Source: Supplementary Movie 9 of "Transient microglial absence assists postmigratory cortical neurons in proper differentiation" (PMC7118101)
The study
The authors film microglia in the developing mouse cerebral wall, in slices and in utero, and test what guides their positions and how they affect neurons in the cortical plate (CP), the zone where neurons accumulate after migrating.

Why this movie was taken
It checks one of the methods for exposing CP neurons to microglia. Microglia were sorted from E15 CX3CR1-GFP mice and injected into the CP of isolated E15 wild-type (ICR) brains, which were then cut into 400 µm coronal slices and cultured. Green is GFP in the transplanted microglia; host cells carry no GFP. The grey background appears to be a transmitted-light view of the slice (not stated). Single panel; white broken lines and the label mark the CP. The printed clock runs from 00:00 to 24:00, apparently hours:minutes; the supplement instead states 8 h at one image every 10 min, so the frame interval is uncertain. Scale bar 50 µm.

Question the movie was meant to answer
Where are the transplanted microglia relative to the CP over the culture period, and how do they move?

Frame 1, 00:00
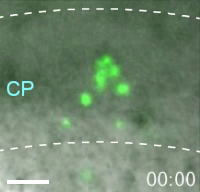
Microglia, the brain's resident macrophages, have been placed in the cortical plate, where postmitotic neurons arriving along radial glia settle and begin to differentiate. From other work, microglia in mouse cortex become sparse in the plate around E15-E16 while remaining in the meninges and in deeper zones, with Cxcl12-CXCR4 signalling among the proposed guides. The transplant therefore puts phagocytic, cytokine-releasing cells next to neurons that would normally meet few of them. It works as an exposure method only if the cells survive and stay, rather than crawling out toward the meninges or the deeper wall. GFP from the Cx3cr1 locus marks only donor cells, so any host microglia are invisible here.

At the start, the donors are mostly inside the plate: several are packed together about midway through its roughly 160 µm depth, two bright cells lie just deeper, and fainter ones sit near its inner border. One faint cell is already beyond that border, probably delivered there by the injection. The separate bright cells are compact and round, about 15 µm across, without resolvable processes. This fits cells that lost their branches during sorting and have not yet re-extended them, while the clump probably marks the injection site. Fainter cells may simply lie out of focus. Motility cannot be judged yet.

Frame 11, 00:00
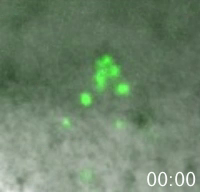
The transplanted microglia have not moved or changed shape, because the clock still reads 00:00 and this appears to be the same moment shown without the cortical plate outline. The clump, the two round bright cells and the fainter deeper cells all keep their positions, so this says nothing yet about whether the donors are motile, resting or damaged by sorting.

It does fix the baseline: most donors start within the plate, and one faint cell already lies beyond its inner border. With the outline gone, later positions have to be judged against the border drawn earlier, which holds only if the slice itself does not shift or deform in culture. Movement of individual cells relative to one another would point to crawling, whereas a shared displacement of all of them would more likely be tissue drift.

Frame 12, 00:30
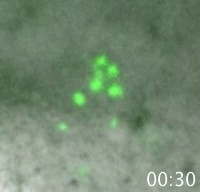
The transplanted microglia are beginning to rearrange individually within the cortical plate, which suggests that at least some survived sorting and injection. Most donors and a dark tissue landmark shift together by several micrometres sideways and about 3 µm deeper, so much of the apparent movement is probably slice drift. Differences beyond that shift are more informative: the clump loosens, with a gap opening between its cells, and GFP in its innermost part gathers into a compact body slightly deeper than drift alone explains, leaving a fainter trail behind. This would fit a soma advancing while its rear retracts, although overlapping cells changing focus could look similar.

The two separate cells stay compact, with no clear long processes, so there is no sign yet of re-ramification. The faint cell beyond the inner border moves about 7 µm toward the plate relative to the tissue around it, while the faint cells near the border largely move with the tissue, so no common direction or exit from the plate is evident. Speed remains uncertain because the frame interval is disputed.

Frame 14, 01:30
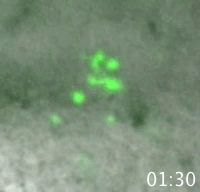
The transplanted microglia are remodelling within the cortical plate, which strengthens the case that several are alive and motile. The innermost clump cell stays compact through 01:00, then by 01:30 its bright body gives way to a dimmer band joined to the neighbouring donor, which itself elongates; the earlier trail toward the outer clump is broken. The neighbour gains most of the GFP signal that the clump cell loses, so one cell probably crawled onto the other, though overlap cannot be told from true contact, nor fusion assumed. The inward advance suggested earlier was not sustained; this cell turned sideways instead.

The outermost donor now curves around a dark centre, with a faint short projection to its side. That could be a curled process, a vacuole or a phagocytic cup, but engulfment is unproven.

The tissue drifts about 5 µm outward. Beyond that, the deepest cell moves roughly 7 µm pial-ward, whereas one faint cell near the inner border moves about 8 µm mostly sideways, along the border. The rounded separate cell barely moves, so motility differs between cells, and no donor is seen leaving the plate.

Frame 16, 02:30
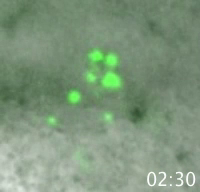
The transplanted microglia round up and reshape without travelling far, so over this hour their motility is mostly local cortical remodelling rather than migration out of the plate. The bridge across the clump is gone by 02:00, leaving a small dim body on one side and a large bright one on the other. The bright body keeps the GFP it gained, carrying about 1.7 times the signal of the round separate donor, then broadens to about 20 µm and becomes roughly triangular. The bridge was therefore probably a donor crossing onto its neighbour, so that two now lie piled together, rather than a process extended and pulled back. The dim body left behind could be a third, smaller donor or a shed part; one spreading cell or fusion cannot be excluded.

The outermost donor loses its curved, dark-centred form and becomes compact by 02:30. It probably retracted a curled process; a vacuole or phagocytic cup that closed cannot be excluded, and no cargo is visible.

Tissue landmarks drift again, mainly outward, accounting for much of the displacement. The round separate cell and one faint cell near the inner border lag by a few micrometres, so no shared direction emerges. No donor crosses the border or clearly ramifies.

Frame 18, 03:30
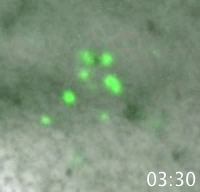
The brightest donor mass has become polarised, the clearest sign so far that transplanted microglia are using active, probably actin-driven shape change inside the cortical plate. Its triangular body first extends a corner toward the inner border by 03:00, then withdraws its opposite side, leaving an oblique oval roughly 25 µm long by 03:30. After subtracting about 5 µm of mainly sideways slice drift, its centre has shifted roughly 8 µm, obliquely deeper. Front extension before rear withdrawal fits crawling, but if this is still two piled donors, one sliding past the other would look the same.

One outermost donor also moves about 5 µm away from its neighbour, mostly after 03:00, opening a gap between them. It becomes dimmer and more irregular, probably by spreading or leaving focus rather than losing GFP. The round separate cell and the faint cells near the inner border largely follow the tissue, so the cluster is loosening locally, with no shared direction or exit from the plate.

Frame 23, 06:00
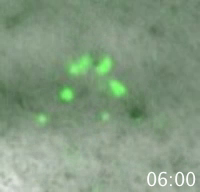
The transplanted microglia keep meeting and separating within the cortical plate, so their motility still reshuffles the group rather than dispersing it. After the 1-2 µm of tissue drift is subtracted, the small inner donor moves roughly 15 µm sideways and pial-ward, mostly after 04:30, until it abuts its outer neighbour.

Across the cluster, a small GFP-positive body links the other outer donor to the polarised mass at 05:00. By 05:30 this body has merged with the outline of the outer donor, and by 06:00 the link is gone; the outer donor is longer and brighter in total, while the mass is shorter, holds about a fifth less GFP and lies some 5 µm deeper. This favours a small cell or part of one passing from the mass to the outer donor, as would be possible if the mass held two donors, over a protrusion of the mass that was pulled back. Changes of focus could still account for part of the shift in signal.

The round separate cell stretches obliquely at 04:30 and then rounds up again, showing that its earlier stillness was not loss of viability. Such a cycle probably reflects actomyosin-driven extension and contraction. No donor visibly leaves the plate or keeps branched processes, so exposure of plate neurons continues.

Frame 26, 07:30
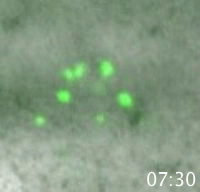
The brightest donor now crawls within the cortical plate as an extend-then-contract cycle, ending roughly 15 µm from its start, obliquely deeper and away from the cluster, after about 3 µm of tissue drift is subtracted. It forms a dimmer leading lobe by 06:30, lies stretched and dim at 07:00, then gathers into a compact bright body further along by 07:30. This fits protrusion followed by actomyosin-driven rear contraction; the brief dimming is probably thinning or a focus change, since the GFP signal recovers. It now carries only slightly more GFP than the round separate donor, well below its total at 03:30, as expected if the earlier mass held two donors and one or part of one has since moved off. A faint GFP patch that was already beside the mass by 02:30 stays behind between it and the outer donor, probably another cell out of focus.

That outer donor rounds up by 06:30 and drifts little. The abutting pair stays together but shifts several micrometres sideways and deeper, its two bodies distinguishable again, so contact did not mean fusion. The separate round cell and the faint donors near the inner border mostly follow the tissue. The cluster is spreading, yet no donor visibly leaves the plate.

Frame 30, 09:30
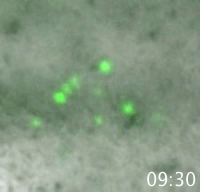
The abutting pair of microglia travels together through the cortical plate until it meets the long-isolated round donor, so donors can re-form contacts as well as disperse. After tissue drift is subtracted, the pair moves roughly 8-13 µm deeper. Its two bodies merge into one compact outline by 08:30, then resolve by 09:30 into two dimmer ones strung in a line to the round donor. Overlap followed by separation or stretching fits better than fusion; the dimming is probably thinning or a focus change. The round donor extends a short point on its far side at 08:30 and withdraws it, without obviously moving to meet them.

The donor that crawled away earlier advances another 10 µm or so obliquely deeper, becoming smaller and dimmer. The faint patch between it and the outer donor largely follows the tissue, probably a separate out-of-focus donor. Another faint GFP signal shifts sideways near the inner border, but no donor clearly leaves the plate.

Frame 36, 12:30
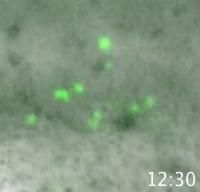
The transplanted microglia now make their longest journeys so far and travel in opposite directions, suggesting individual searching within the cortical plate rather than a shared attraction. One member of the travelling pair slips past the long-isolated round donor by 10:30, then crawls obliquely deeper, fastest after 11:00, until it meets a dimmer donor near the inner border. It covers roughly 50 µm; its former partner stays beside the round donor.

The outermost donor stretches, then moves about 25 µm pial-ward, leaving a small faint GFP body that stays with the tissue. That could be a trailing process, a shed fragment or a second donor once hidden by overlap.

The donor that crawled away earlier resolves into two dimmer bodies between 11:30 and 12:00. They carry nearly equal GFP, together not much less than the single body held, so another donor simply entering focus is less likely. Separation of overlapping cells, stretching or division could explain this; no mitotic figure is resolvable. The faint patch behind it now shifts about 20 µm, sideways and deeper, so it is probably motile too. No donor clearly leaves the plate.

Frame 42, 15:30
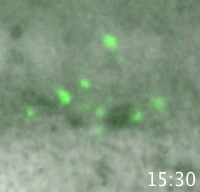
The transplanted microglia now shift mostly in short steps and then pause, with neighbours generally moving apart inside the cortical plate. The gap between the brightest donor and the small one beside it widens by about 8 µm. After tissue drift is subtracted, each contributes roughly 5 µm: the small one steps away, partly pial-ward, while the brightest shifts deeper as it turns obliquely and elongates, probably repolarising.

Near the inner border, the overlapping pair separates by 13:30, so their contact was transient. The deeper member then stays at or very close to the border, without clearly leaving. A donor further along the border moves about 5 µm pial-ward beyond the tissue drift by 13:30 and then pauses, so there is no shared exit direction. The two bodies from the donor that crawled away also separate by about another 10 µm, favouring two cells over one stretched cell; division remains unproven.

Near the outermost donor, the faint GFP body fades; a faint tail then appears at 15:30. This could be a new process or another cell nearby. Another dim signal appears near the border pair by 15:00, probably a donor entering focus.

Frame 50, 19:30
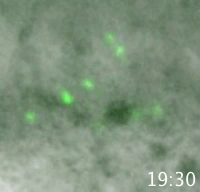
The outermost transplanted microglia reorganises into two bodies within the cortical plate, while most others make only small movements. By 16:00 its body lengthens along the faint tail, pointing deeper, which favours a leading process over a separate cell. After shortening at 17:00, it becomes two-lobed at 17:30, and by 19:30 two smaller, dimmer bodies lie about one cell diameter apart. This could be division, separation of overlapping donors or a stretched cell thinned in the middle; without a nuclear marker these cannot be told apart.

The brightest donor and its small neighbour change shape almost in place, probably by cortical actomyosin remodelling. Beside the inner border, one donor drifts several micrometres deeper, mostly by 17:30.

The donors around the dark tissue patch fade, two of them nearly to background. The brightest cell stays strong, so focus change is likelier than general bleaching, although GFP loss or death is possible. No exit from the plate is visible, but the faded cells can no longer be followed.

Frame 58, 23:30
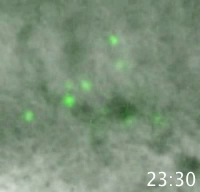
The brightest microglia gives rise to a second, smaller GFP-positive body within the cortical plate. Its elongated form becomes a rounded soma with a dim pial-ward lobe by 20:00. The lobe is separate by 20:30, and by 21:30 it sits beside the small neighbour, where it stays and fades. Separation of an overlapping donor, shedding of a fragment or division could all produce this; with about a sixth of the soma's GFP, an even division is unlikely. The elongation read earlier as repolarisation may therefore have partly been a second body. The bright soma then stays round and largely in place.

The two outermost bodies also move further apart, mainly after 21:30, as the deeper one travels inward and dims while its partner brightens and compacts. This makes independent motility likelier than one stretched cell. Beside the inner border, one donor creeps about 8 µm deeper and dims by 22:30, then steps about 5 µm back pial-ward and brightens by 23:00, so approaching the border does not commit it to leaving.

Around the dark tissue patch, donors remain faint, though one shifts roughly 12 µm sideways and deeper by 21:30, so fading limits tracking without meaning immobility. The trackable donors remain in the plate, without resolvable branching, consistent with sustained exposure of its neurons.

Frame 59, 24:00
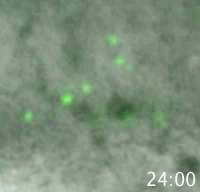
The transplanted microglia are still making small, individual movements within the cortical plate at the end of the movie. With little tissue drift, the deeper of the two outermost donors reverses its inward course: it moves about 4 µm pial-ward and becomes brighter and more compact, leaving a faint patch behind. That patch could be a retracting rear or another out-of-focus body. Its recovered GFP signal supports a focus or shape change behind the earlier dimming rather than loss of the reporter. Its partner barely moves.

The brightest soma shifts about 3 µm while a nearby donor moves about 3 µm deeper. The faint body just pial-ward of the bright soma fades almost to background, as a dispersing fragment or a cell leaving focus would.

Across the recording, the trackable donors remain in the plate, disperse locally without a shared direction, and show no resolvable re-ramification. This supports sustained microglial exposure of its neurons, although the faintest donors cannot be accounted for and speeds depend on the disputed clock.

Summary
Microglia are motile brain macrophages, and here donor cells were placed among cortical plate neurons at E15, when microglia are normally transiently absent from the plate (PMC8732885). At 00:00 most donors form a clump with two compact cells beside it, all inside the plate. By 01:30-02:30 one clump cell has probably crawled onto its neighbour, judging from the GFP one loses and the other gains. Until 07:30 the clump loosens as cells stretch, contract and change neighbours. The brightest cell of that period then crawls about 15 µm deeper in an extend-then-contract cycle, probably driven by actomyosin. Between 09:30 and 12:30 come the longest journeys: one donor travels about 50 µm toward the inner border, while the outermost moves about 25 µm pial-ward. Shorter steps, pauses and reversals follow. Single GFP-positive bodies resolve into two at 12:00, 17:30-19:30 and 20:00-20:30. By 24:00 the donors are spread through the plate, compact and partly dimmed. The 48 image steps fit both 30 min over 24 h and 10 min over 8 h, so speeds differ threefold but the order of events does not. The paper's bead movie (Supplementary Movie 8), whose legend also says 8 h, runs its clock to 24:00, and its 3-h arrowheads match that clock; this leans toward the printed clock here without settling it.

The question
The movie answers this partly: position well, movement less so. The trackable donors stay within the cortical plate, as the 00:00, 07:30, 15:30 and 24:00 frames show. The border is drawn only at the start and the slice deforms by several micrometres, differently at different depths, so later positions near the border are approximate. Donors move individually, with reversals and pauses, inward, pial-ward and sideways; 09:30-12:30 shows this best. No shared route toward the meninges or deeper wall appears, whereas in Supplementary Movie 1 marked resident microglia in the E14 plate move toward the meninges. Age and preparation also differ between the two. The faint cell starting beyond the inner border shifts pial-ward but is lost from about 10:00, still outside the plate, and several others fade, so complete retention is unproven. One slice, no depth information and the disputed clock leave general behaviour and true speeds open.

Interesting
The donors stay compact without resolvable branches, though motile. In Supplementary Movie 1, resident microglia show evident thick processes and elongated bodies at a similar display scale, so processes that coarse should probably have been visible here. The donors may remain amoeboid after sorting, or fine or out-of-focus processes may be too dim to see. I am moderately confident about the rounded somata, less about absent processes. High-resolution stacks of transplanted and resident microglia in the same slice would test this.

Single GFP-positive bodies become two. At 12:00 and 17:30-19:30 the two carry nearly equal GFP, whereas at 20:00-20:30 the new body has only about a sixth of the other's. Even splits would fit division or two overlapping donors parting; the uneven one fits a fragment or a small hidden donor better. The splits are clear, their cause is not. A nuclear reporter, EdU and three-dimensional imaging would distinguish these.

A dark tissue patch near the inner border grows from about 260 µm² at 07:30 to 500 µm² at 15:00 and 730 µm² at 19:30, with donors beside it that later fade. It might be damaged tissue that attracts microglia, which migrate toward laser lesions in mouse cortex (PMC13476746), or simply tissue that blocks light or shifts focus; recruitment is a low-confidence guess. Cell-death staining, cell-free injections and tracking around a small laser lesion would test it.

